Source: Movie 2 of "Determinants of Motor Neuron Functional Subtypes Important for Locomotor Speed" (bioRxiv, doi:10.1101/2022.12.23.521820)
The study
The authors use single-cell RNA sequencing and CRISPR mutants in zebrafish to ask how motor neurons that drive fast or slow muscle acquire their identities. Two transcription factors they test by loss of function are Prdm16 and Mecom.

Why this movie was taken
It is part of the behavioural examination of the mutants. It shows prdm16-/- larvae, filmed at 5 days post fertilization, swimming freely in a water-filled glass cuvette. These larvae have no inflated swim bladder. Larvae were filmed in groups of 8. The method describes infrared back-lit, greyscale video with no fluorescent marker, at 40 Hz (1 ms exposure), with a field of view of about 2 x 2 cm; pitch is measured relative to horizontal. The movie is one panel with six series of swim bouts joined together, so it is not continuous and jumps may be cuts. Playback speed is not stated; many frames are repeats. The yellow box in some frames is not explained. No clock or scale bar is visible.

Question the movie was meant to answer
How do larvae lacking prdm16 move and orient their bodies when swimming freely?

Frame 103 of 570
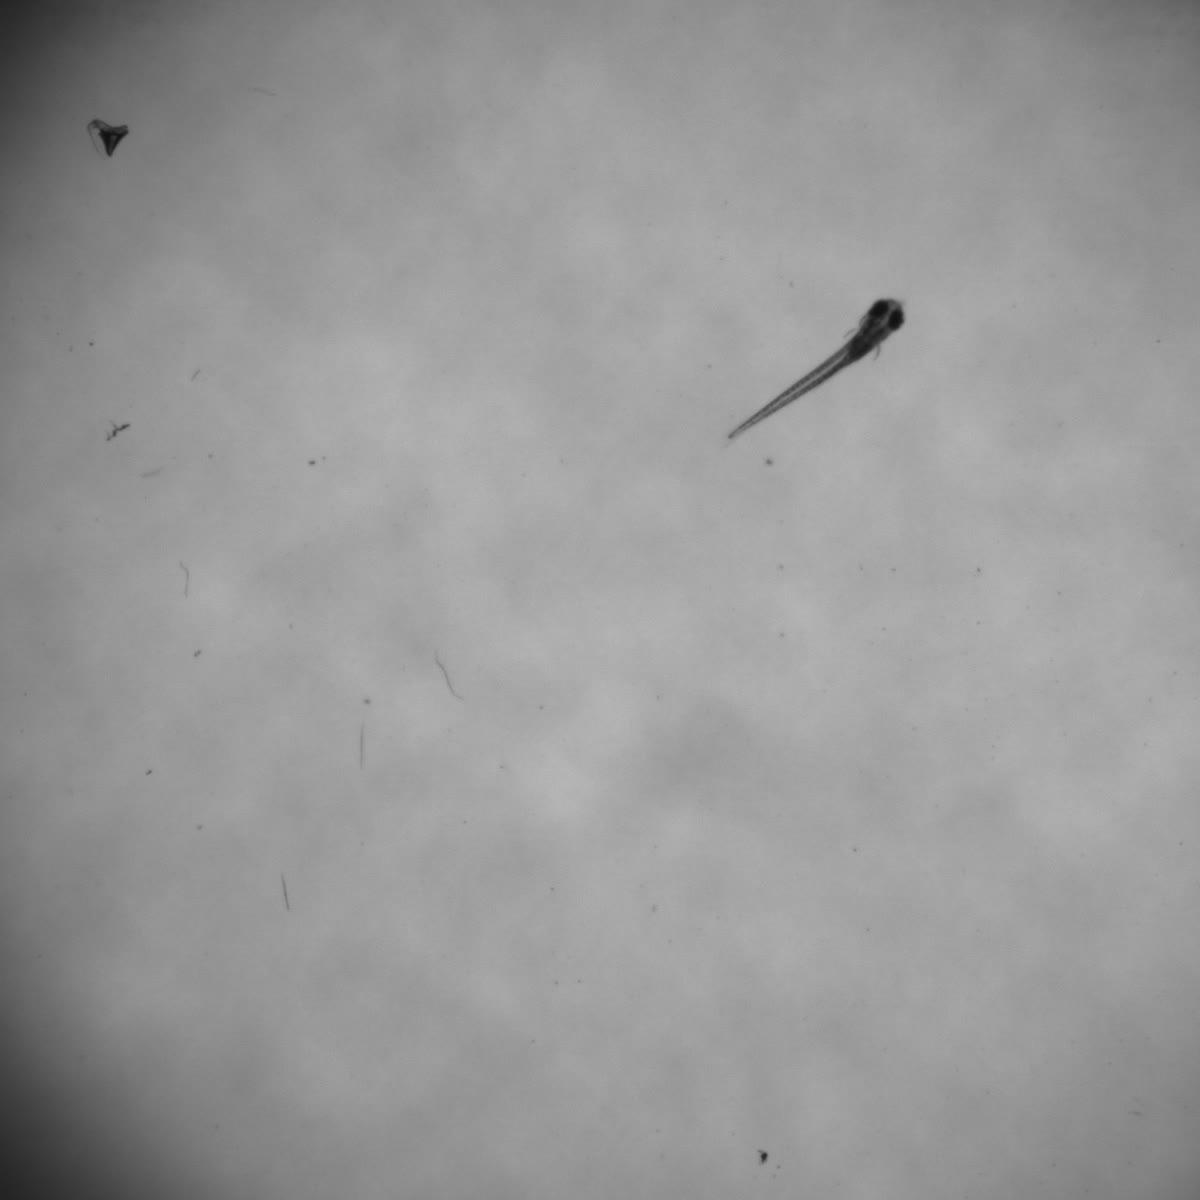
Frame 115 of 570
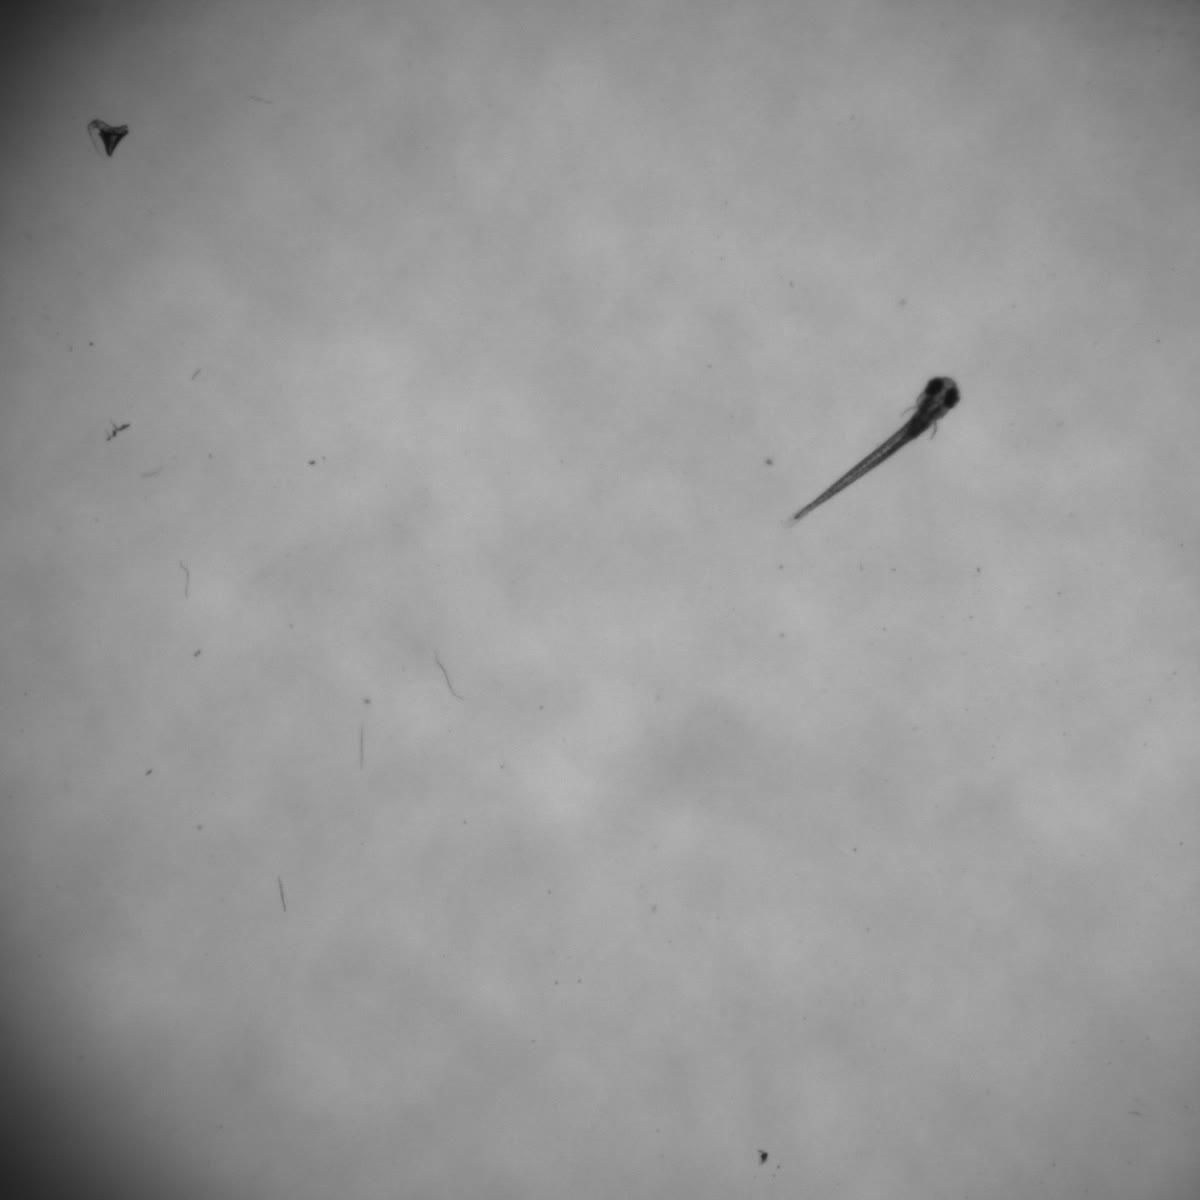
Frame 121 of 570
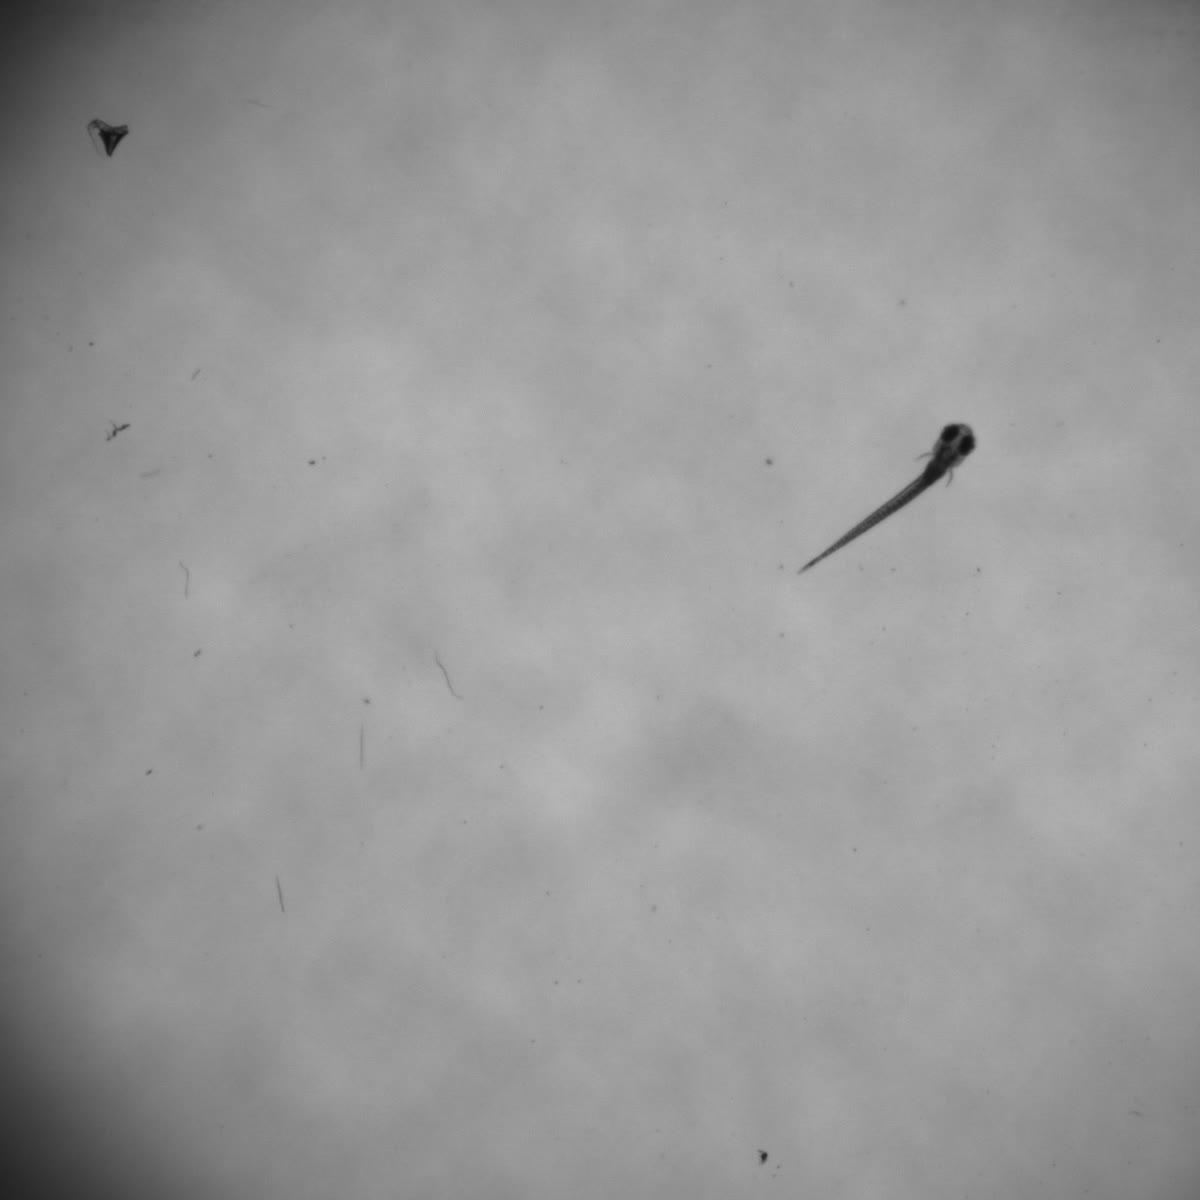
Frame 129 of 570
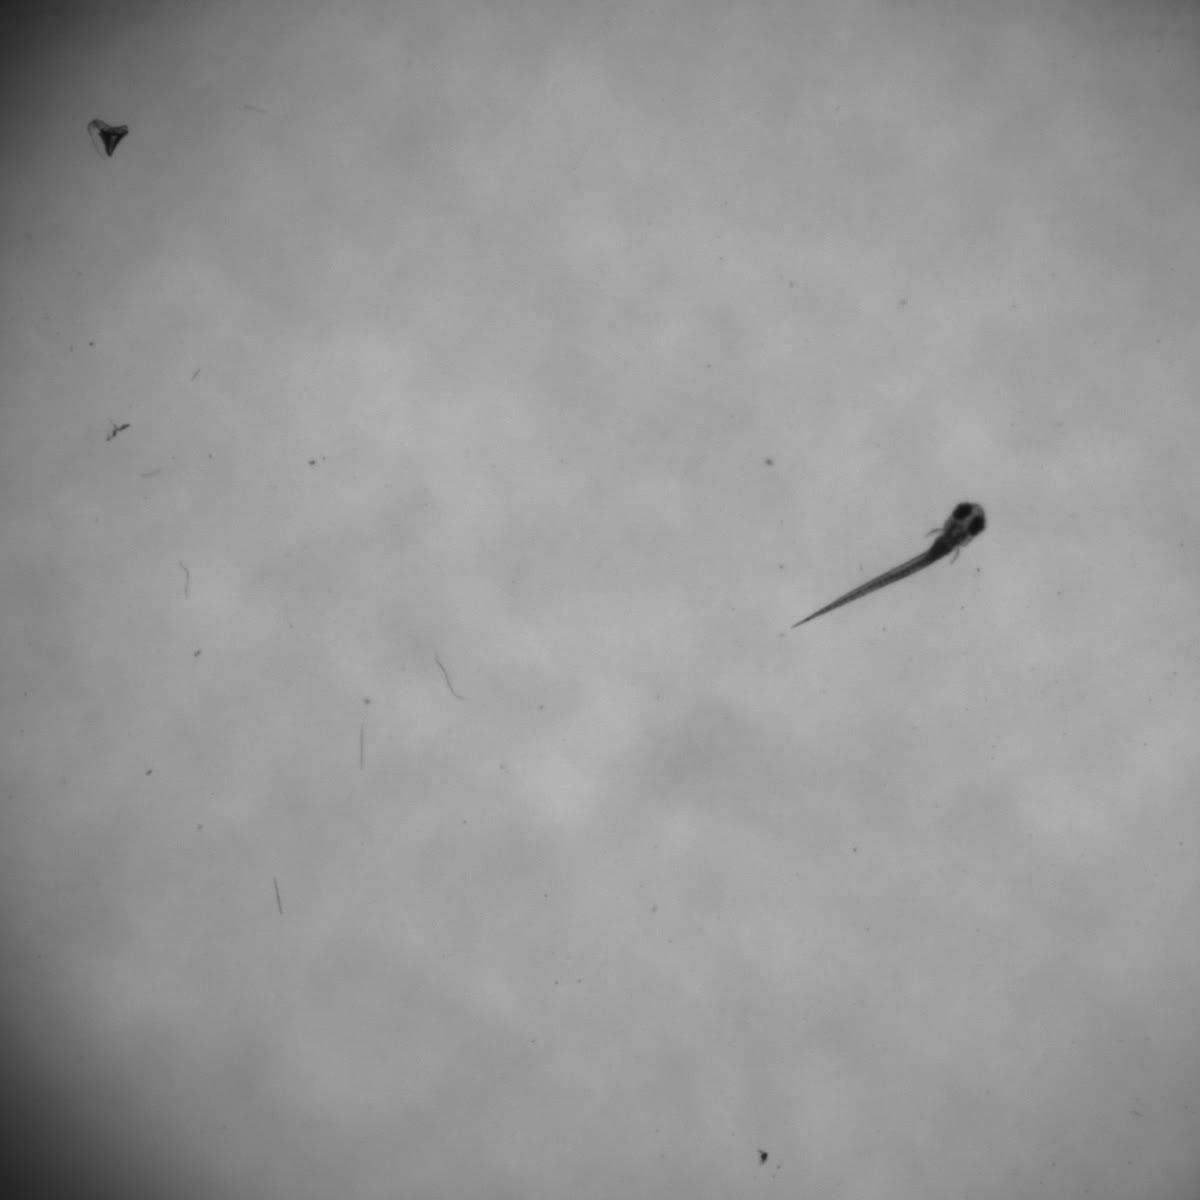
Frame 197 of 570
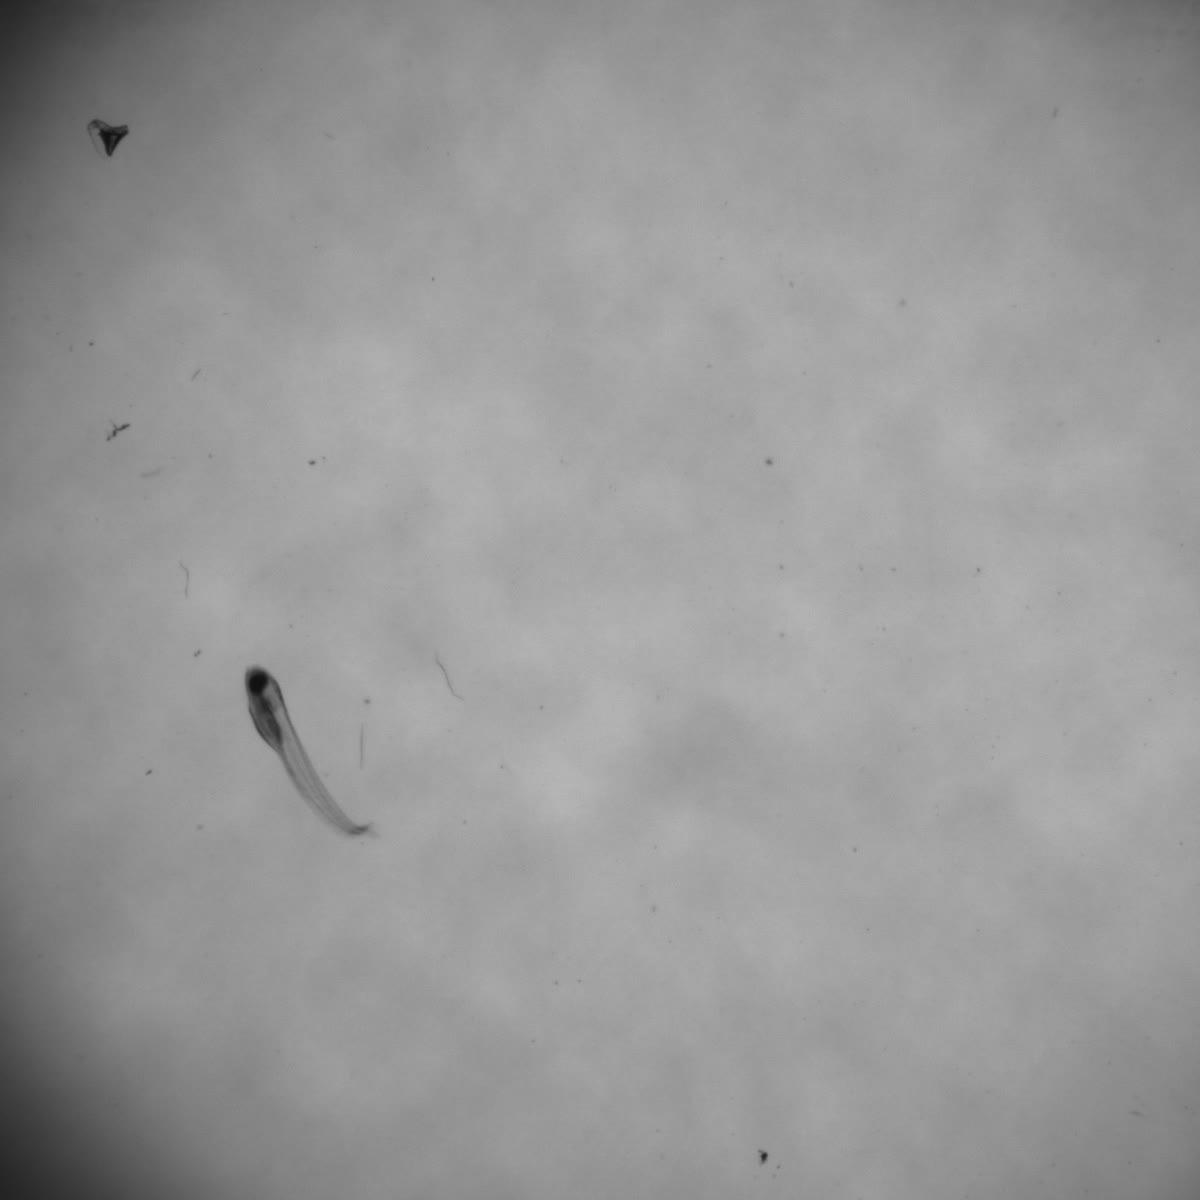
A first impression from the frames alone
A sustained head-up bend behind the head while the larva lies on its side, possibly a surviving vestibular body-bend reflex. Seen: with both eyes visible (rolled about onto its side), the larva holds a kink behind the head. The head tilts up more steeply than the trunk and tail, most clearly at frames 138, 153 and 169, where the tail is close to level. It is present between tail beats, while frames 31 and 41, earlier in the same series, look nearly straight, so a fixed spinal deformity is less likely. Because the larva is rolled, this is mainly a sideways bend toward the upper side. Established: wild-type larvae rolled to one side bend the body near the swim bladder toward the ear-up side, which offsets gravity from buoyancy and produces righting torque. Inference: the mutant may sense roll and command the right bend, but get too little torque without bladder gas. Passive loading should tend to droop the heavy head, the opposite of what is seen. This would weaken the summary's guess of a simple inner-ear defect and favour a fault downstream of sensing.

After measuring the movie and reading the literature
Side-lying mutant fish bends toward its upper side
In two clips, young zebrafish lacking the prdm16 gene that have rolled onto their side mostly hold their body bent towards the upper side just behind the head, as normal fish do when tilted; whether this is a working balance reflex or passive bending while sinking has not been tested.

The cause could not be tested: these movies hold no anaesthetised or otolith-deficient mutants and no bladderless siblings lying on their side. What can be tested is whether the bend exists and where it points.

It exists. Along the midline, the head is turned to the upper side in 56 of 56 frames from 129 to 184, median 15 degrees, with the kink at swim-bladder level. In straight-tail pauses it grows from 4.4 degrees (f94-103) to 19.2 (f157-172), then falls to 16.0. Near vertical, earlier in the series, the body is within about 5 degrees of straight.

I counted all six series. Of frames with both eyes apart and the trunk at least 30 degrees from vertical, 76 of 79 in series 1, 16 of 18 in series 3 and 4 of 4 in series 6 bend up by more than 3 degrees; none bends down by that much. Three series have no such frames. Series 1 and 3 head in opposite directions and bend in opposite image directions, both upward. These are at most two animals, with frames not independent, and series 6 is too short to weigh. Frames 398-400 count against: rolled, tilted, nearly straight.

Place and direction match the wild-type vestibular body-bend reflex. In that work, bladder-deflated wild type kept bending while tilted and mostly failed to right. So a bend without righting is known. Missing gas is not enough here, because bladderless controls in Movie 1 stay dorsal-up; mutants must also lack righting by swimming (inference).

Several measurements weaken the reflex reading. Fall speed rises with the bend, so passive loading remains possible, although the fastest fall goes with a smaller bend. Upright controls and mecom larvae show no head-up bend (medians -1.6 and -2.6), but upright prdm16 frames show +8.4 (f443-449), so part may not depend on roll. A near-vertical control also seems to hold its head toward vertical. Dorsal and ventral views cannot be told apart.

The paper's text, Figure S8 and supplementary PDF report the lost roll and pitch control but not this bend. They offer motor causes with caution, not an ear defect.

I commit to a reflex-like active bend at about 50%. If right, roll is sensed and part of the fault lies later. The known reflex uses slow-type hypaxial muscle while Prdm16 marks fast motor neurons, so sparing would make sense; that link is inference. Tilting anaesthetised mutants, otolith-deficient mutants and bladderless siblings would decide it.

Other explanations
1. Passive bending while sinking (drag, gravity), about 22%. For: fall rises from 7.4 to 12.6 px/frame as the bend rises; within pauses the bend grows as the trunk rotates in 10/15 runs of series 1 and 4/4 in series 3, but 0/1 in f385-395. Against: at the fastest fall (14.4) the bend is lower, 16.0; sinking upright controls and mecom larvae show no head-up bend (medians -1.6, n=97 frames; -2.6, n=136), but that is the dorsoventral plane, and upright prdm16 frames by the same measure gave +8.4 (n=23), which goes against using it as a clean control. The first reader's claim that a heavy head should droop is unproved; drag on the tail could give the observed sign.
2. Steering bias or general head-raising during swimming, about 18%. For: tail beats every few frames; the upright-mutant bend; a near-vertical bladderless control also holds its head toward vertical (Movie 1 f228-229, by eye; tracking unreliable). Against: bend persists with a straight tail.
3. Projection through changing roll, about 7%: possible for the f94-112 step, unlikely after it.
4. Fixed curvature, about 3%: series 1 is straight near vertical. Across different animals it is not excluded.

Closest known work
Nearest, opened: PMC10006170 (Nat Commun 2023). Same: bend at the swim bladder toward the ear-up side under roll; deflated wild type keep bending while tilted but do not right (median roll 15.9 deg at 4 s, 15.2 at 1.7 s). So 'right bend, no righting without gas' is already known. Pathway: tangential nucleus, nMLF, posterior hypaxial muscle (slow-type PHM fatigue is mentioned). Differs, and what is left as new: a prdm16 mutant, free, far larger tilt, beating its tail.
Seen in search only, not opened: PMC10151581, PMC9908314, PMC10723429 (vestibular and vestibulospinal work); PMC9790675, PMC11949483 (PRDM16 in mouse cochlea). No search returned a report of this bend in prdm16 zebrafish.

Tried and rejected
- Fixed deformity, in series 1: near 0-5 deg when vertical.
- Repeated frames: none in f69-184. Water flow: specks nearly still.
- Change of view as whole cause: eye separation stable from f112.
- Telling dorsal from ventral view: attempted, not decidable.
- 'Bend is set by trunk elevation alone': fails within f154-184 and between f94-103 and f112-122.
- My earlier statement that f266-306 and f385-395 are two series: wrong; freeze frames put both in series 3.
- Movie 1 as a rolled control: no suitable pauses; a second object at the bottom edge contaminates tracking and was not used.

